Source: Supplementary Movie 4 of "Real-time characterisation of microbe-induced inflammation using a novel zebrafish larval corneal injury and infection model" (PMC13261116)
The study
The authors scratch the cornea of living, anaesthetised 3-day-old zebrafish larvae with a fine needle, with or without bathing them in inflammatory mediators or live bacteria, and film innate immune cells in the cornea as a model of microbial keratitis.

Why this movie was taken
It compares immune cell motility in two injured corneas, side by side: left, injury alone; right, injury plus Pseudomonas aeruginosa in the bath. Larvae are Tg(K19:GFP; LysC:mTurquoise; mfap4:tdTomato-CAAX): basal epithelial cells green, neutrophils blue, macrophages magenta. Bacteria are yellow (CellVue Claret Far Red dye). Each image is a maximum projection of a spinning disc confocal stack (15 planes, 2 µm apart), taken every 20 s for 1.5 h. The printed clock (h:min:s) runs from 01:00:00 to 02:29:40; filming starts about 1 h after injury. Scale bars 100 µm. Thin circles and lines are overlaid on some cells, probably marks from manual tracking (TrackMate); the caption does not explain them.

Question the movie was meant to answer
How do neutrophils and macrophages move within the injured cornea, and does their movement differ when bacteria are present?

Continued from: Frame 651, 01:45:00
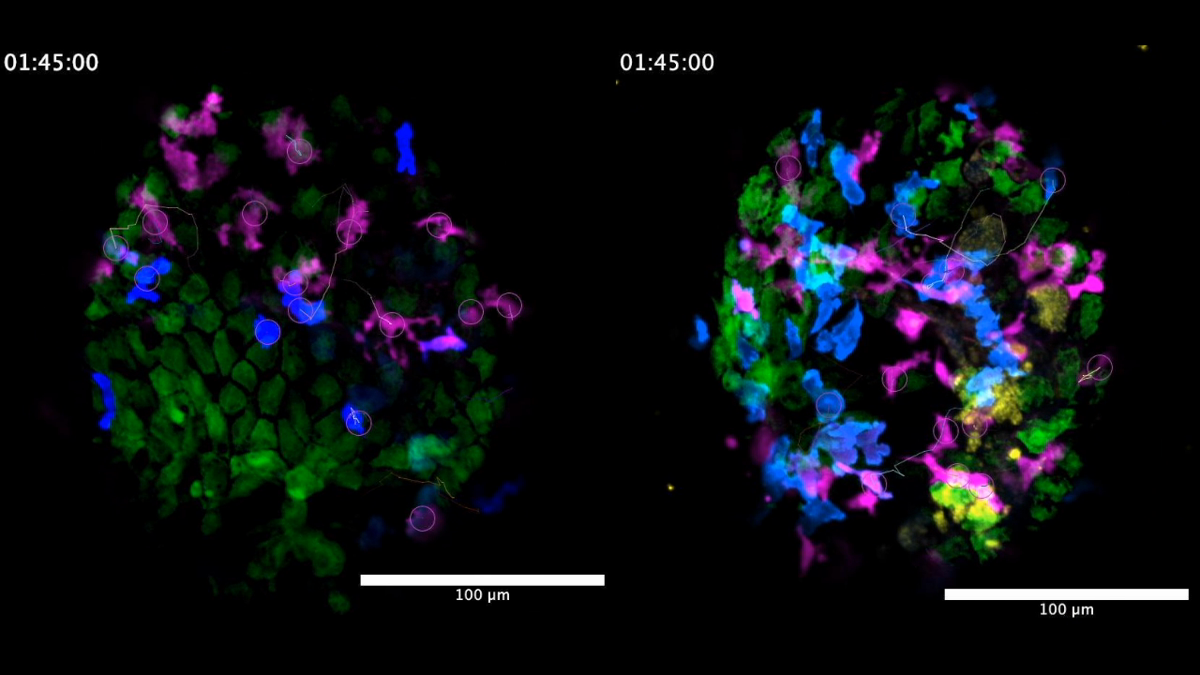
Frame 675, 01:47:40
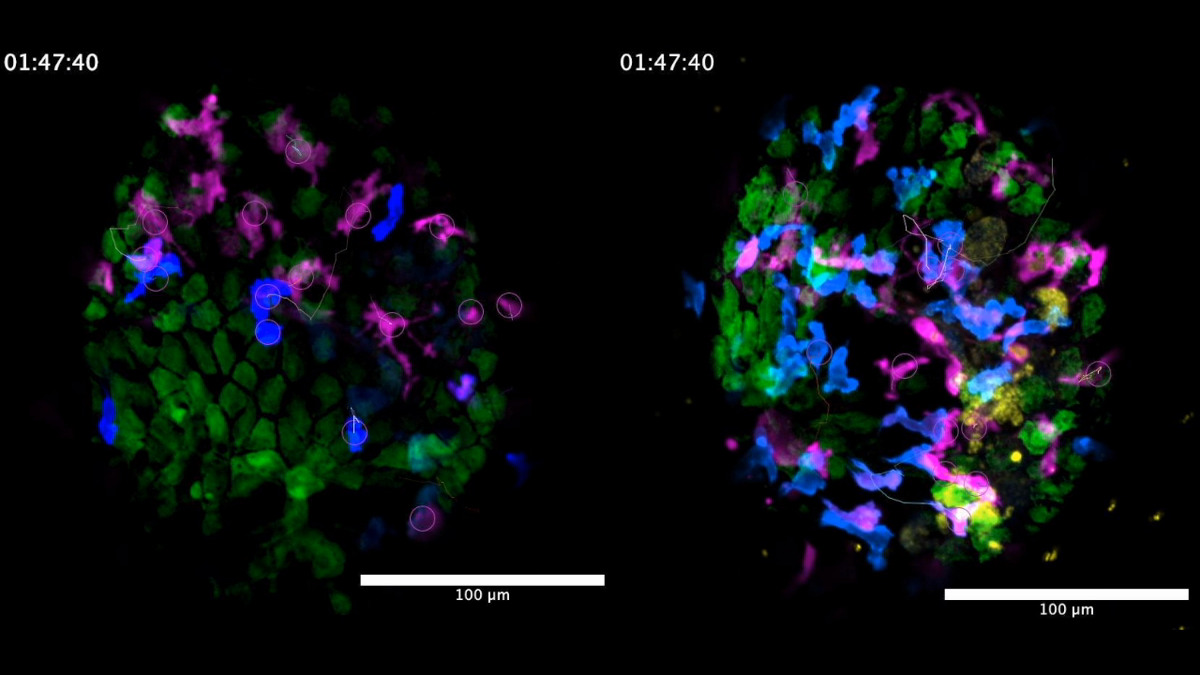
In the bacteria-exposed cornea, the lower neutrophil group breaks up within about a minute. Several of its cells, some with weak mfap4 signal, stretch into parallel spindles and crawl toward macrophages around a patch bright for both K19 and bacterial dye near the margin. The macrophage that had approached this group reverses, covering about 35 µm at 13 µm/min to reach that patch. This weakens my idea that neutrophils were recruiting it; a cue from the patch or its resident macrophages, probably infected or dying epithelium, would explain the shared direction. Attraction is not universal: one neutrophil from the group crawls the other way, about 20 µm. At the upper immobile body, a neutrophil that had left turns back, suggesting repeated probing. Bodies and dye persist.

With injury alone, the upper neutrophil travels about 28 µm to a macrophage, and another leaves the central macrophage to touch its stationary neighbour. Brief encounters thus occur without bacteria, but fewer cells converge.

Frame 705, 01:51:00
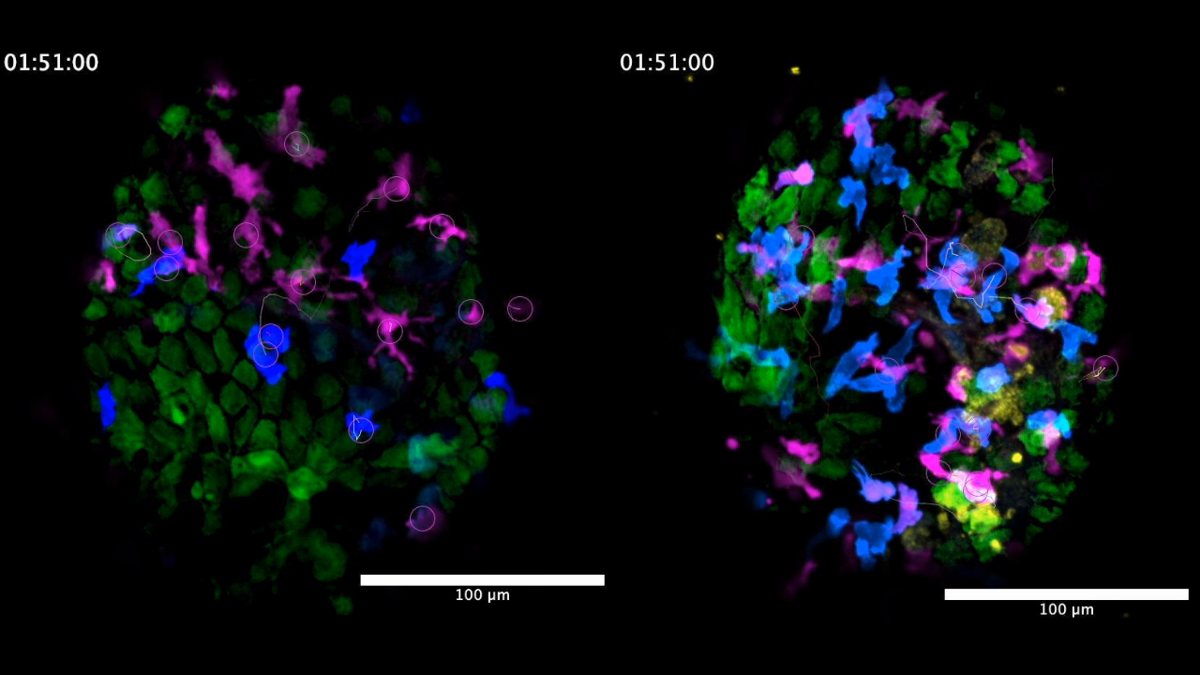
Neutrophils in the bacteria-exposed cornea are dividing among several sites, with macrophages serving as one stopping point. One neutrophil in the K19-poor gap stretches toward a nearly stationary macrophage and meets it by about 01:49:20, and a second joins from above within about a minute. Cues from that macrophage could attract both, though the gap may simply be easy to cross. In contrast, the neutrophil spread over the dye deposit pulls in its extensions and becomes nearly round without leaving, so it has probably stopped migrating.

A double-labelled cell leaves the group beside the upper immobile body and crawls about 40 µm, at roughly 12 µm/min, to the lower one. Its bright leading end overlaps that body, so it may be probing or nibbling it, but both bodies persist. Of the spindles heading for the K19- and dye-bright patch, one reaches the nearby dye deposit while another stalls short. My shared-cue reading therefore fits only some cells.

With injury alone, the central neutrophil pair stays together. The upper neutrophil moves inward past a macrophage travelling the opposite way, so that meeting did not hold either cell.

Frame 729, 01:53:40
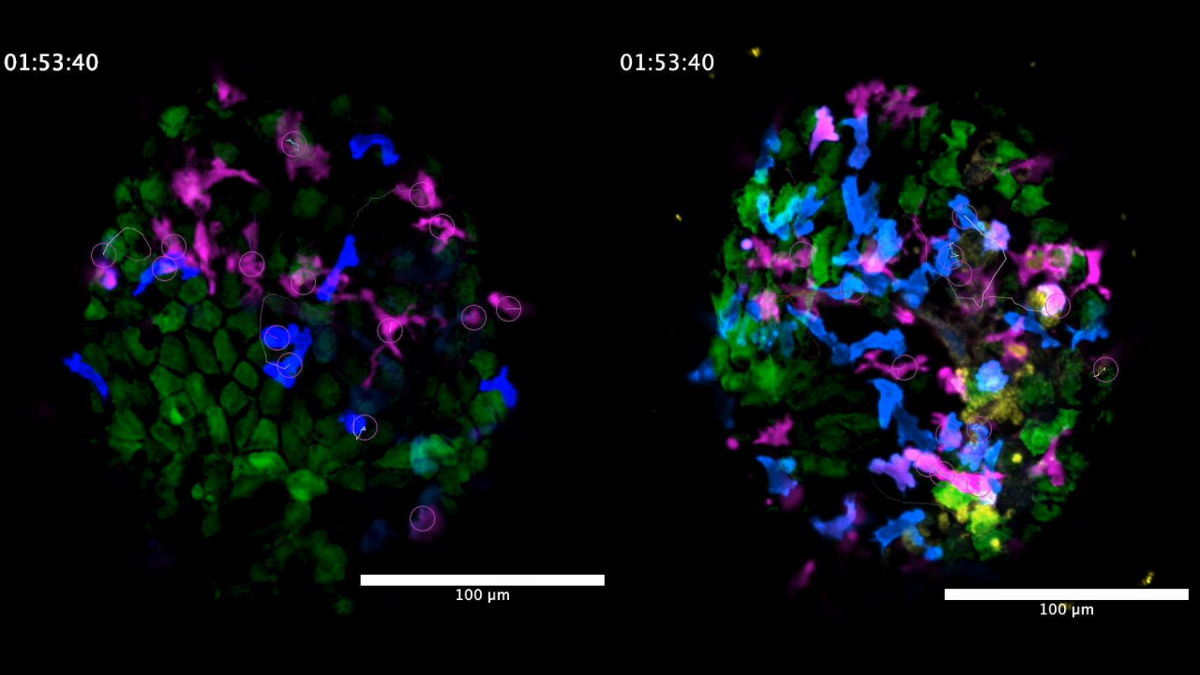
Neutrophils in the bacteria-exposed cornea are crossing and circling the immobile bodies, which fits repeated probing of objects too large to engulf at once. From about 01:51:20 a neutrophil spreads over the upper body, then uncovers it by 01:53:20, leaving cells at its upper edge and the body's dye-bearing material in place. The double-labelled cell at the lower body rounds up and slides to its far side without leaving, so it probably adheres or nibbles, but no uptake can be shown. Two round macrophage vacuoles near the margin, one long seen to enclose material, now clearly show bacterial dye. Because mfap4-labelled membrane rings them, engulfed material is the likeliest content.

In the K19-poor gap, the two neutrophils part from their macrophage by 01:52:00, one crawling away below while the macrophage barely shifts, so any attraction was brief. The spindles near the K19- and dye-bright patch also split: one ends beside its macrophage, the other near the lower margin. Another neutrophil crawls about 25 µm from the margin to the cells below the dye deposit.

With injury alone, a neutrophil enters from the upper margin and another stretches toward the central macrophages. The central pair stays together, while an upper macrophage shifts and extends a long arm, so macrophages also explore without bacteria.

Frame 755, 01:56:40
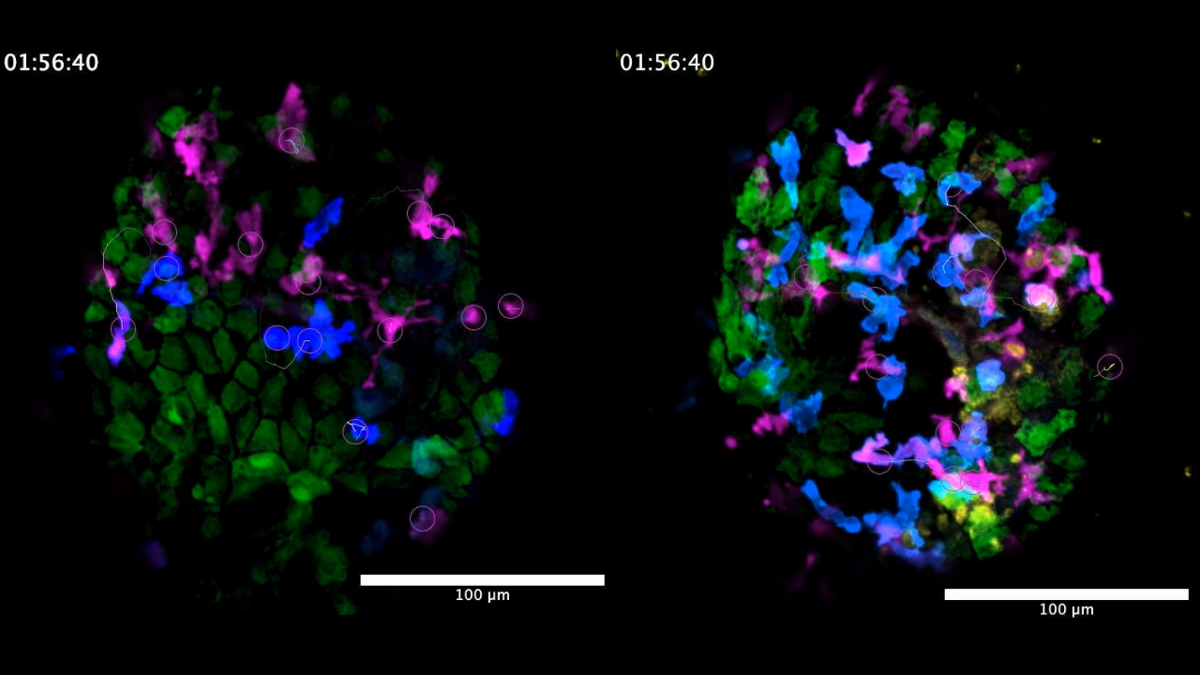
Neutrophils are revisiting sites as well as leaving them. In the bacteria-exposed cornea's K19-poor gap, one below the central macrophage reaches it by 01:54:40 and stays about two minutes, so my "brief attraction" reading was too strong. Another leaves that area and crawls about 25 µm to the gap's far edge.

A double-labelled cell stretches across the upper immobile body around 01:55:20, then gathers on its other side, leaving the body in place. The one at the lower body shifts only a few micrometres, which favours adhesion or nibbling over a passing visit. Neutrophil signal newly overlaps the K19- and dye-bright patch, while a double-labelled cell stretches away into the gap, so cells come and go even there.

With injury alone, the neutrophil near the central macrophages joins the stationary pair by about 01:55, making a cluster of three. Small-scale clustering therefore occurs without bacteria, perhaps through neutrophil-derived signals. A double-labelled cell elongates and follows the margin for about 30 µm, and the upper neutrophil crawls roughly 36 µm inward.

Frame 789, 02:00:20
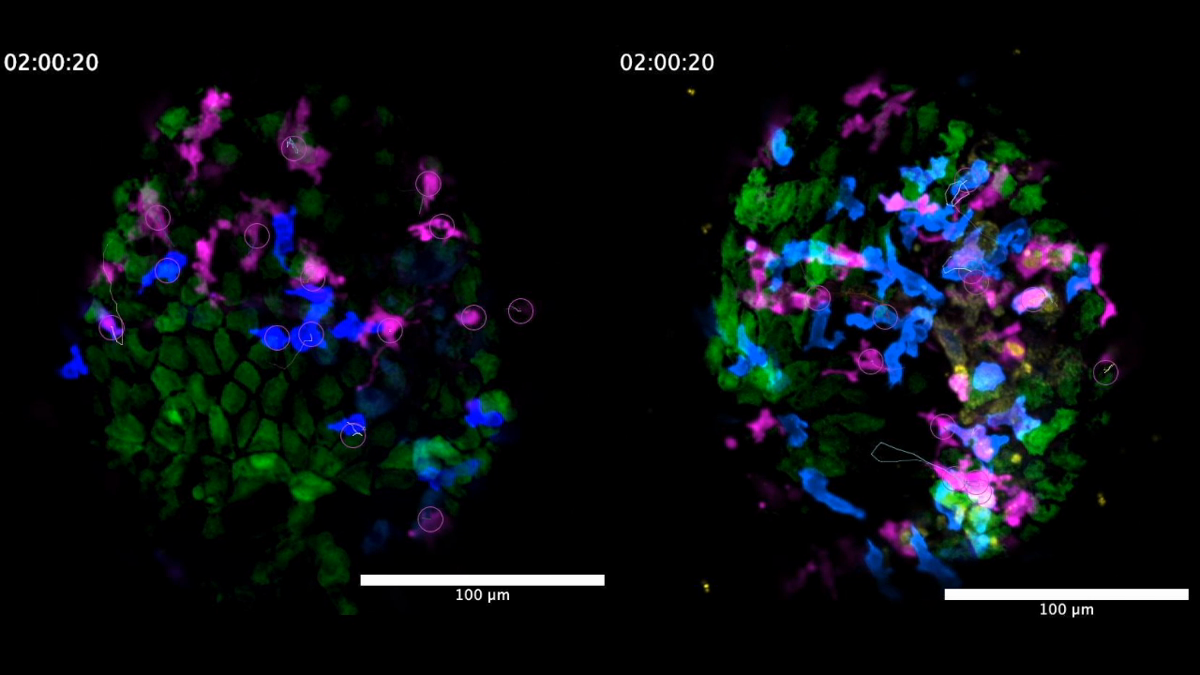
Neutrophils and double-labelled cells are making short excursions and then doubling back, as in local searching. In the bacteria-exposed cornea, the double-labelled cell extended into the K19-poor gap turns around 01:57:40 and crawls about 30 µm back to the K19- and dye-bright patch within two minutes. An attractive cue or easy path could explain its return. The patch's dye becomes less visible beneath leukocyte signal, but covering and uptake cannot be separated.

One double-labelled cell does the opposite and stays put on the lower immobile body, whose visible dye shrinks to a ragged remnant at the cell's edge. Gradual removal by that cell is plausible, though the body could also be breaking up beneath it. The upper body persists. The neutrophil beside the central-gap macrophage stays until about 01:59:40, longer than I reported, then stretches toward neutrophils advancing from the gap's upper edge. Another double-labelled cell travels about 30 µm toward cells around the upper body.

With injury alone, the three-neutrophil cluster loosens, so it was not a stable swarm. The upper neutrophil approaches it, then pulls back. The central macrophage retracts most arms without travelling, while the double-labelled margin cell shortens and pauses. Neutrophil signal also appears near the lower side margin.

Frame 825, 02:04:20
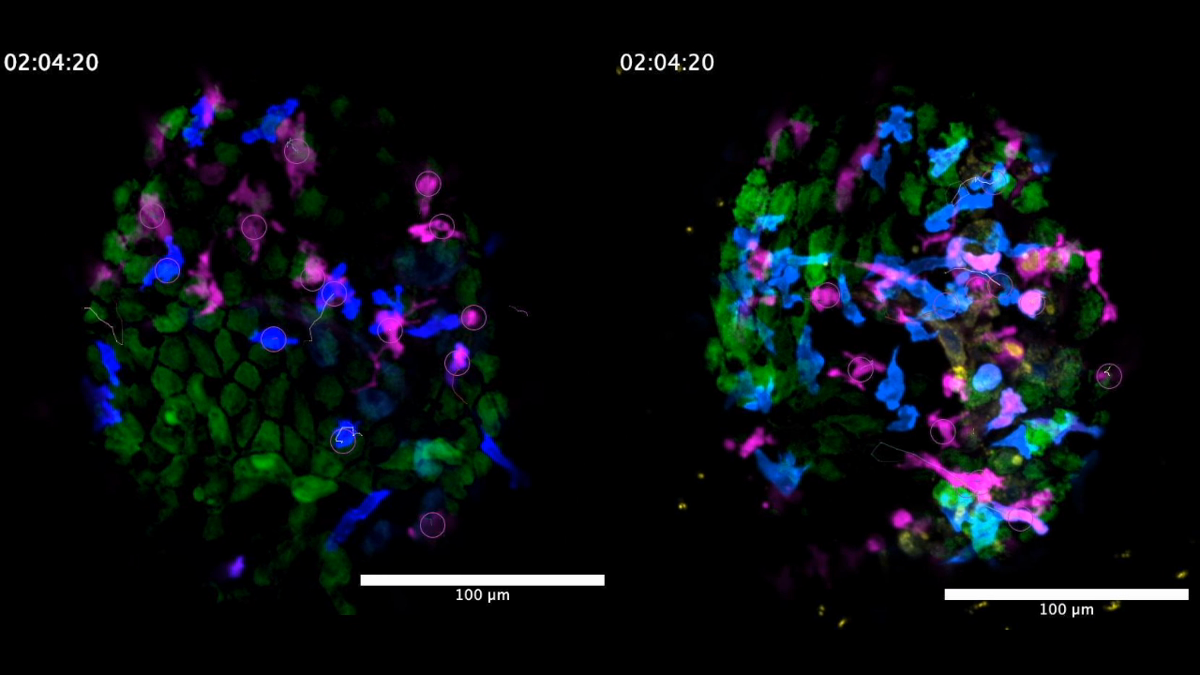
Some cells carrying both leukocyte markers are converging on the upper immobile body in the bacteria-exposed cornea. One moves about 35 µm, at roughly 9 µm/min, and overlies the body by 02:03. Another leaves the gap's upper edge after 02:02:20 and elongates toward the same area. A shared cue, perhaps from dying tissue, is plausible, and the upper body persists. The lower body, however, is now only a small dye-bright remnant beside the double-labelled cell that has stayed on it since about 01:51, and the dye deposit has also lost much of its visible dye. Removal by leukocytes or break-up of dying cells could explain both losses.

At the K19-poor gap, the neutrophil chain contracts into a cluster between those sites while one member breaks away and pauses beside the central macrophage, again showing mixed decisions. The rounded neutrophil at the deposit has stayed fixed since about 01:51, so it may be arrested or dying. In zebrafish tail wounds, neutrophils that seed swarms also round up and stop without being apoptotic (PMC8298094), but no swarm forms around this one.

With injury alone, the upper neutrophil travels about 45 µm back to an upper macrophage, and another enters from the upper margin. The former cluster disperses further, with neutrophils now flanking a macrophage that holds its place. The double-labelled cell at the margin slips out of view, while another moves inward at the opposite side. Exchange and long runs therefore continue without bacteria.

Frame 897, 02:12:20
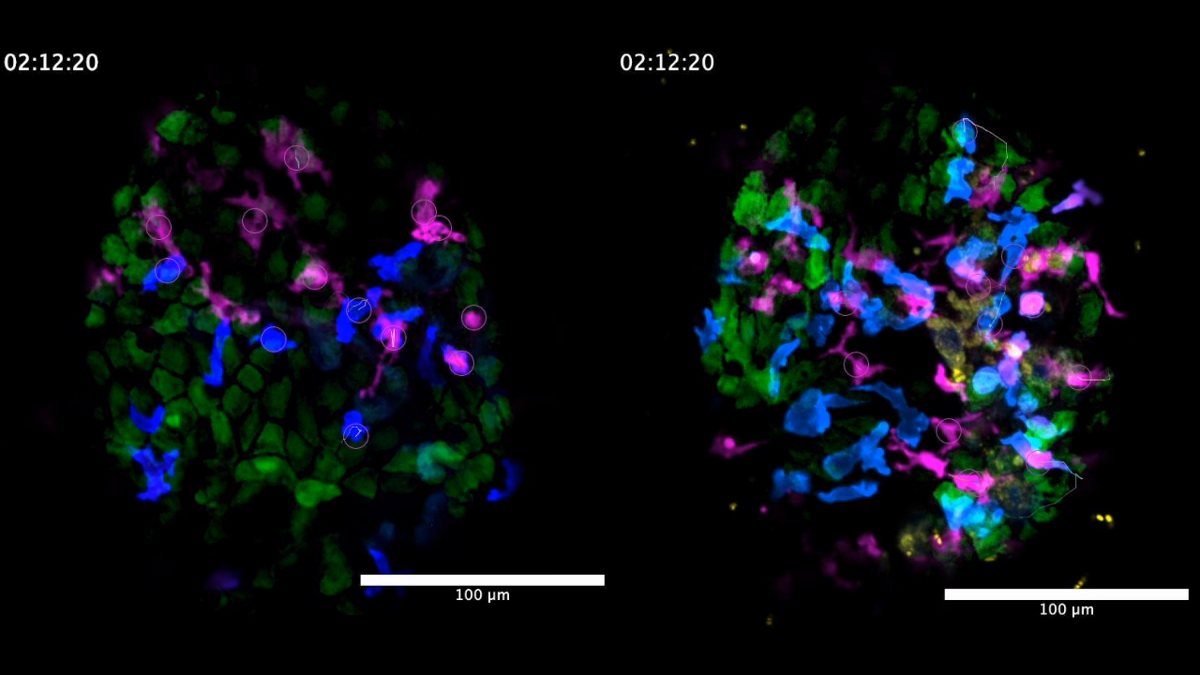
Neutrophils in the bacteria-exposed cornea are shifting from the clustered sites into the lower K19-poor gap. The chain near the upper immobile body thins, while cells from above and the side collect below the central macrophage, which barely travels. By 02:09 they form a loose group, then spread apart again, which fits a short-lived shared cue or simply easy passage.

Dye-bearing material is turning over at the same time. The lower body is reduced to a speck beside its attached double-labelled cell, and the original lobed deposit has faded, while an adjoining cell, about 35 µm away, brightens with dye around an oval, dye-poor centre resembling a nucleus. It is probably a newly dye-loaded, dying epithelial cell. The macrophage vacuoles near the margin keep gaining dye, which supports uptake of some of this material. A double-labelled cell overlying the upper body around 02:07 probably leaves toward the margin, about 35 µm in four minutes. The upper body is mostly hidden under leukocytes, and the rounded neutrophil beside the deposit remains fixed.

With injury alone, one upper neutrophil probably runs about 95 µm down through the epithelium (roughly 12 µm/min), passing a stationary neutrophil, while another exits above. Neutrophil-labelled area has about doubled here since the start, so slower accumulation and long runs do not need bacteria; repeated massing is what differs.

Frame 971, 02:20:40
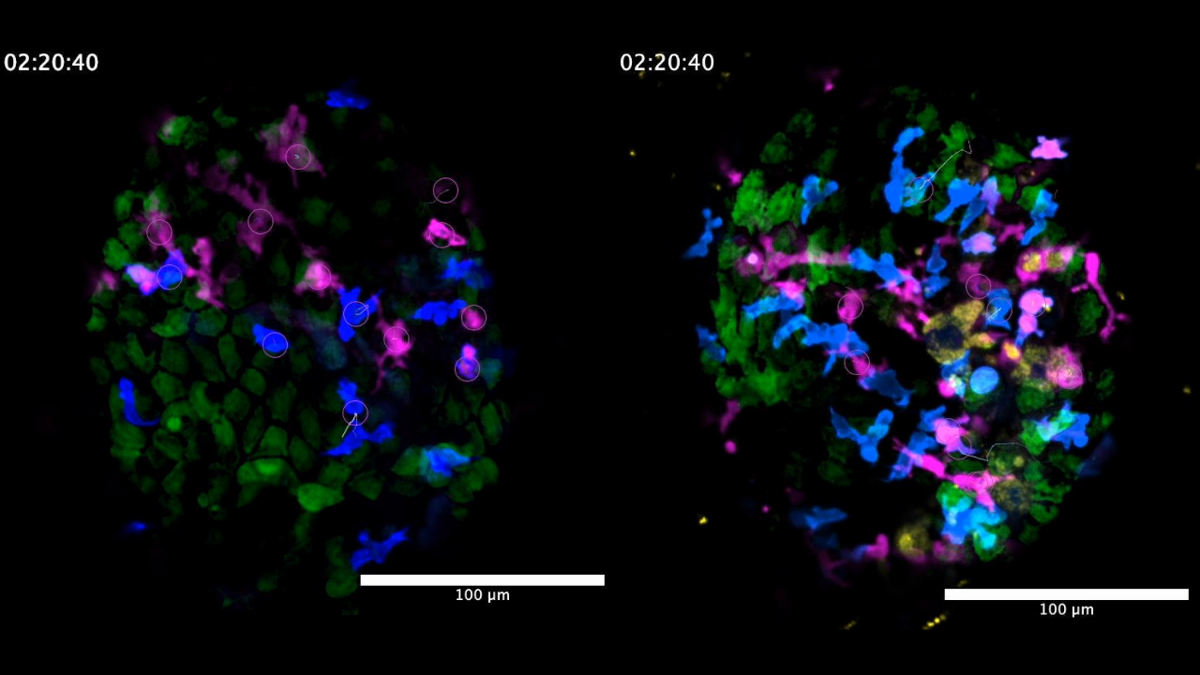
Neutrophils in the bacteria-exposed cornea are dispersing again, even beside conspicuous damage. The lower-gap group breaks up, with several cells lining up by the central macrophage. Neutrophils mass at the upper immobile body around 02:16–02:17, then scatter by 02:19, leaving little of the body visible around a double-labelled cell. It may have been dismantled over these repeated visits, but the step itself is hidden. A double-labelled cell near the lower margin crawls about 35 µm to nearby macrophages, whereas the one at the lower body's site has not left.

The newly dye-loaded cell beside the old deposit is now largely uncovered: granular, lobed, with a sharper dye-poor oval. A similar body emerges nearby, partly overlain by a macrophage that has pulled in its tail. This strengthens the reading of dye-loaded, probably dying cells. They may contain bacteria, but CellVue is lipophilic and could also have transferred into host membranes. Few neutrophils gather on the exposed cells, arguing against strong attraction now.

With injury alone, neutrophils also mass beside the central macrophage around 02:15, then separate, two ending toward the side margin. Another probably crosses about 65 µm of epithelium to join a lower neutrophil. Brief massing is therefore not unique to bacteria; it differs more in scale and frequency.

